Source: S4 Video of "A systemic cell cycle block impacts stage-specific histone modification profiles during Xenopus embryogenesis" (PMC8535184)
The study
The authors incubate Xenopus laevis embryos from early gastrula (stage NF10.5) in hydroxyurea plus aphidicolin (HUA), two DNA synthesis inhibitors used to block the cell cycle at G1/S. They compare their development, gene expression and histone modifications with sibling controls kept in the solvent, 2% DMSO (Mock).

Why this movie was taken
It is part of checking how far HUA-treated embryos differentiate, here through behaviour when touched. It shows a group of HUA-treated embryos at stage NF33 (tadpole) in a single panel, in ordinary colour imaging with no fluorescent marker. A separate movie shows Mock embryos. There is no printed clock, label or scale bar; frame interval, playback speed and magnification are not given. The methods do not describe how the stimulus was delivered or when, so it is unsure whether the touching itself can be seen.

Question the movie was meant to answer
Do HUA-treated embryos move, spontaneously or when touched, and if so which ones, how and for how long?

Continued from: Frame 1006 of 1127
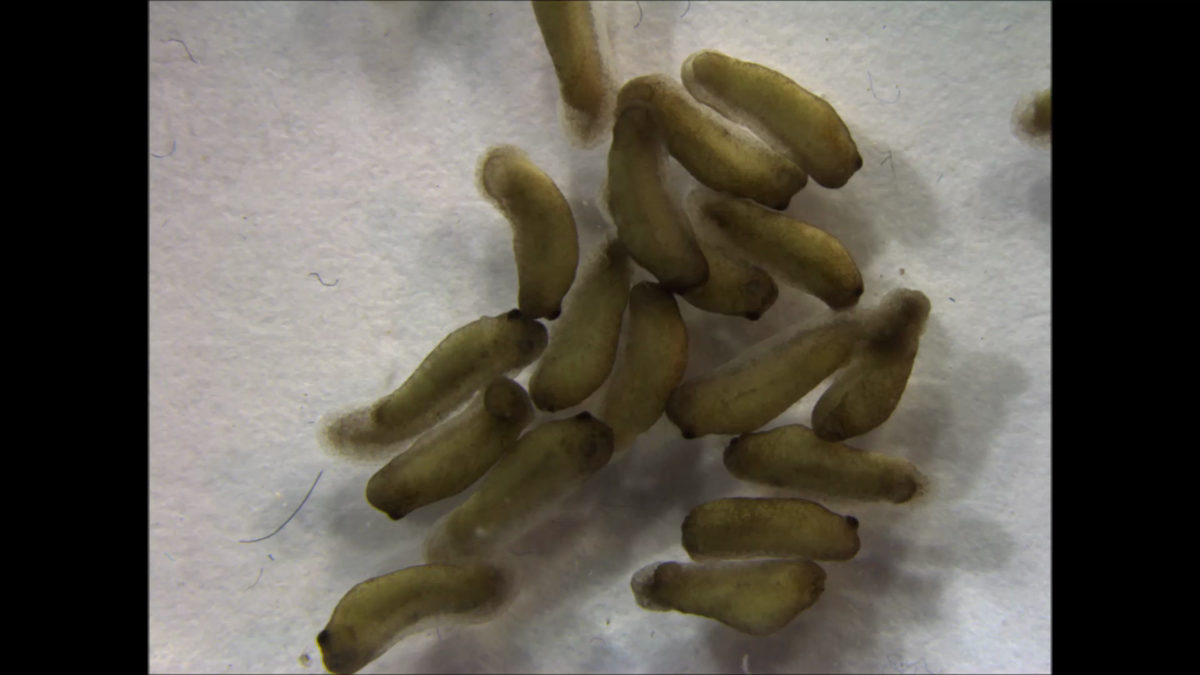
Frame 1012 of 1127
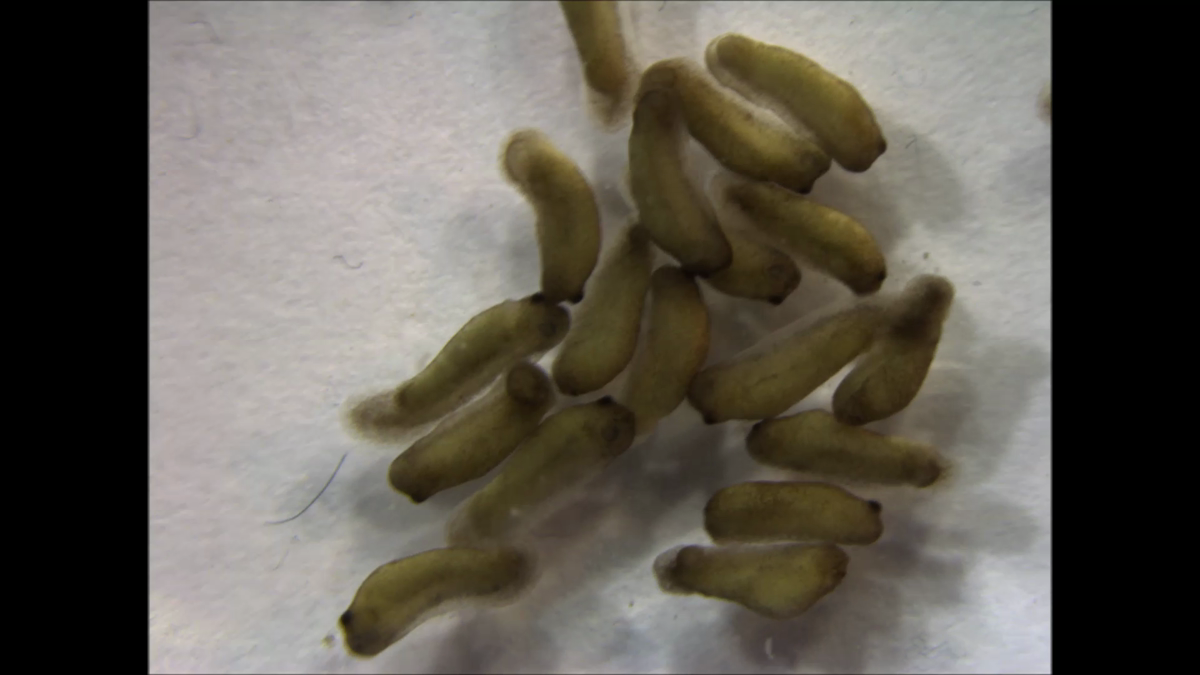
The HUA-treated embryos generate no visible movement of their own here. All of them shift together with the debris over the fixed background and keep their curves and spacing almost unchanged, so the dish probably moved and no muscle drive is needed to explain it. The forceps are out of view, and none of the embryos still visible keeps swimming, so the bout evoked just before did not spread through the group. The jolt was a mild mechanical disturbance to every embryo at once, but too weak and uncontrolled to test Rohon-Beard or trigeminal sensitivity.

The pale finned tail at the field edge belongs to the embryo that has been partly outside the field throughout; it moves only with the rest, so it too is at rest. The recent swimmer is still out of view, so the length of its bout remains unknown.

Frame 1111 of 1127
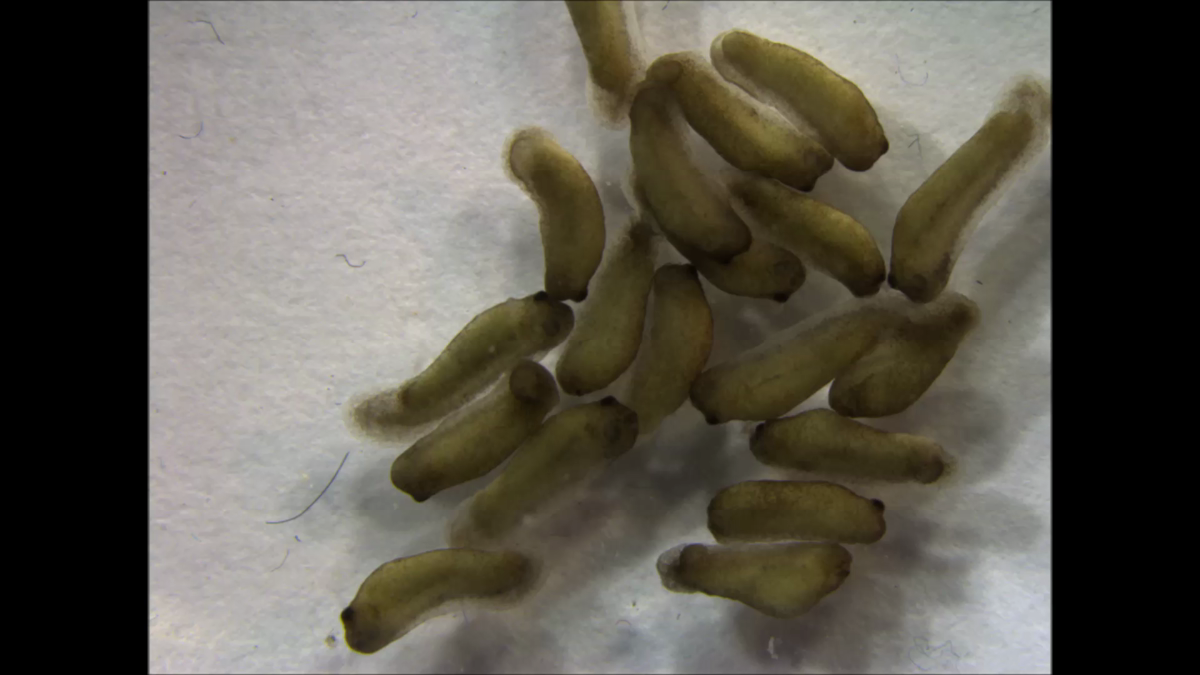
A HUA-treated embryo swims back into view and brakes among its resting siblings, probably the animal that left after its head was touched. Its head, with the dark cement gland, appears at the field edge, and the body then covers about a body length head-first. It next advances only slightly, nearly straight, until its head lies between a neighbour's head and the V-shaped pair, whose overlapping ends shift as if nudged.

No forceps are visible, so trunk muscle and its motor drive either stayed active after the touch or restarted unseen, perhaps spontaneously. Stopping head-on again fits cement gland inhibition, but blockage or a bout ending itself remain possible.

The other embryos stay still apart from tiny settling shifts, so without touch, swimming remains confined to a few. Embryos that flexed under the forceps show no spontaneous bends now, which suggests that most need a stimulus to move.

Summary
HUA-treated embryos built excitable trunk muscle and, in several of them, a working path from skin touch to muscle, despite blocked DNA synthesis from early gastrula. In normal tadpoles, Rohon-Beard or trigeminal neurons sense touch, and hindbrain and spinal circuits drive the trunk muscle. Two embryos swim by frame 4, before any probe appears, and both rest by frame 163. Forceps then touch the group. A central embryo curls twice under flank touches (frames 203 and 221). Around frames 391 to 397, the partly hidden embryo arches after a tail touch, a neighbour bends into a near U and a third hooks into a J. The swimmer inside the group curls into a U as forceps sweep its trunk (frame 525). The partly hidden embryo arches again (683). The other original swimmer coils after a flank touch (731) and after a head touch (765). One swimmer leaves after a head touch near frame 939, bending to both sides, and probably the same animal returns by 1111. Many other displacements are passive pushing, and the recording has a gap just before frame 571.

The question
Largely answered for the movers. At least five of about nineteen HUA-treated embryos bend by their own muscle, perhaps seven with two less certain cases (frames 397 and 909). Only the two original swimmers clearly swim, and only at the start is swimming seen without a visible probe, though an earlier touch is possible. Touch-linked flexions usually begin within a few frames of contact, last a few frames and end in the same place; swimming bouts are short and stop by themselves or against neighbours. Durations in seconds are unknown. Most embryos show no clear response, including after probable contacts (frames 166 and 889). In the separate Mock movie, touched tadpoles swim off and the group thins out, whereas here the group largely stays, so HUA embryos respond less often or less vigorously. Uneven contact and hidden twitches prevent a response rate.

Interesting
1. Motor output is graded among siblings: silent, a single flexion, or swimming. Some may have fewer neurons, weaker connections, or less functional muscle. The unevenness is fairly certain, its cause unknown. Calibrated touch, motor nerve recordings and direct muscle stimulation in the same embryos would locate the failure; staining for neurons, muscle and residual DNA synthesis could then be compared with each response.

2. Swimmers repeatedly stop with the head against a neighbour (frames 148, 568, 773 and 1111). In normal tadpoles head pressure stops swimming through GABAergic hindbrain neurons (PMC8699619). That pathway may have formed, but blockage, mucus adhesion or a bout ending itself would look alike; confidence is low. Gentle cement gland pressure during swimming, with and without a GABA-A blocker, would test it.

3. Movement may pass from one embryo to another. A U-bend follows a neighbour's tail swing (frame 393), and a resting swimmer flexes when another's head meets it (955). Contact between siblings could act as touch, but moving water or chance timing is possible; confidence is low. Filming isolated and grouped embryos at high speed would test it.

